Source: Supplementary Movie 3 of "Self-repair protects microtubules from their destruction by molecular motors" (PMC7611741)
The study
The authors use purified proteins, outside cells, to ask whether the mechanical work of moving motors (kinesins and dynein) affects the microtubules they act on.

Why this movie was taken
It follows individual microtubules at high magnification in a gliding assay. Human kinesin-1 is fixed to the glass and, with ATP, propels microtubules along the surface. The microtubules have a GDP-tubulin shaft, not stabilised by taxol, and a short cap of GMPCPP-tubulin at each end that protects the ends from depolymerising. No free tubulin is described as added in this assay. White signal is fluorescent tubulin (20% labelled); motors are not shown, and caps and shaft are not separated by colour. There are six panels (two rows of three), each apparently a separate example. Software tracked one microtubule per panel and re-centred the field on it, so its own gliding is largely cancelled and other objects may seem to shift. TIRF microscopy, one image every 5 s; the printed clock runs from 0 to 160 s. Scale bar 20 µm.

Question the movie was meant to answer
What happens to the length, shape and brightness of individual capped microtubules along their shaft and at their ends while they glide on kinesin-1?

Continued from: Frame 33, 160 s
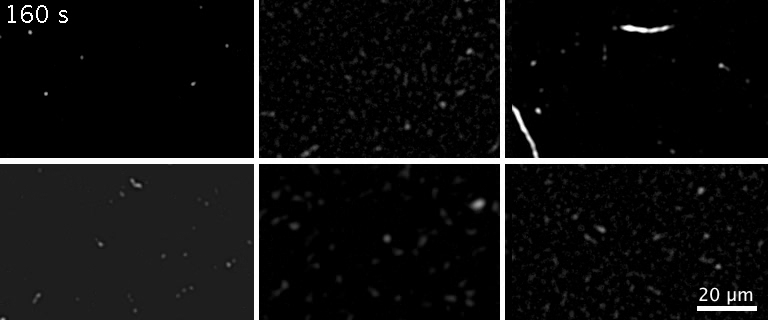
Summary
Kinesin-1 fixed to the glass uses ATP to push microtubules along. Their GDP-tubulin shafts are metastable and should persist mainly because neighbouring dimers hold each other straight and GMPCPP caps protect the ends. For about 95 s all six tracked microtubules glided, bent, straightened and crossed neighbours with nearly constant lengths of about 20–30 µm (0, 35 and 65 s). Several shafts had dim sites that returned at the same place, sometimes from the first frames. The upper-left microtubule then broke by 100 s, the lower-left by 110 s, the upper-middle and lower-middle by about 120 s, the upper-right by 125 s and the lower-right by 130 s, at those sites wherever they could be followed. A break probably exposes uncapped GDP-tubulin, whose protofilaments peel apart. Broken ends retreated toward the outer ends, and by 140 s only specks or possible cap remnants remained of the tracked microtubules. Bright bystanders were still gliding at 160 s, so motors remained active and not every lattice had failed.

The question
Length stays nearly constant until a shaft breaks internally, then collapses within roughly 5–20 s. Shape changes reversibly: sharp bends pass along shafts that then straighten. Brightness falls locally and intermittently before breaks: at 60, 65, 75, 85, 90 and 95 s in the upper-left; repeatedly from 30 to 120 s in the upper-right; near mid-shaft from 65 s in the lower-left; at 100–115 s in the upper-middle; from about 105 s in the lower-middle; and only briefly, at 120–125 s, in the lower-right. No tracked end visibly shortened first, and outer ends barely moved after breakage where they could be followed (lower-middle, 120–130 s).

The movie alone does not show that motor work caused the breaks, and six apparently selected examples give no lifetime. In companion movies of the same study, the number of taxol or GMPCPP microtubules on kinesin-1 stays roughly constant for 15 min. Capped GDP microtubules almost all disappear without free tubulin but not with it. So neither gliding nor imaging alone destroys every microtubule; lattice stability and repair matter. In separate work with capped GDP microtubules and no free tubulin, half the gliding ones remained after about 14 min, against 85% after 30 min on motors made static with AMPPNP [PMC13159159]. That supports motor stepping as an accelerator.

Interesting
1. Weak sites precede breakage. The upper-right notch, 8–9 µm behind the leader, recurred from 30 s and lay within the gap at 125 s. The upper-left shaft was dim near its later break at 0–10 s, so that site may predate the observed gliding. It could be a growing defect, or a sparsely labelled stretch. I am confident that these sites recur, and only moderately that they are defects. Test: measure local intensity over time in fully labelled shafts, then add tubulin of a second colour to see whether it incorporates there.

2. Sharp bending does not cut immediately. The upper-middle and lower-right shafts each passed a bend and survived about 40 s more, although a bent untracked neighbour in the lower-right panel may have parted at its bend at 5 s. Bending may be elastic, or leave hidden damage; sustained kinesin-driven buckling elsewhere breaks microtubules mostly where curvature is high [PMC13159159]. Test: compare each site's curvature history with break positions, varying motor density.

3. Loss is very fast. Broken ends retreated at about 1 µm/s or more, and cap-like remnants often vanished too, though one untracked remnant of about 2 µm kept gliding from 90 s until it left the field after 110 s. Pre-existing damage, additional breaks or detachment could contribute; confidence is low at 5 s intervals. Test: image faster with differently labelled caps, and compare with laser-cut shafts, with and without active kinesin.

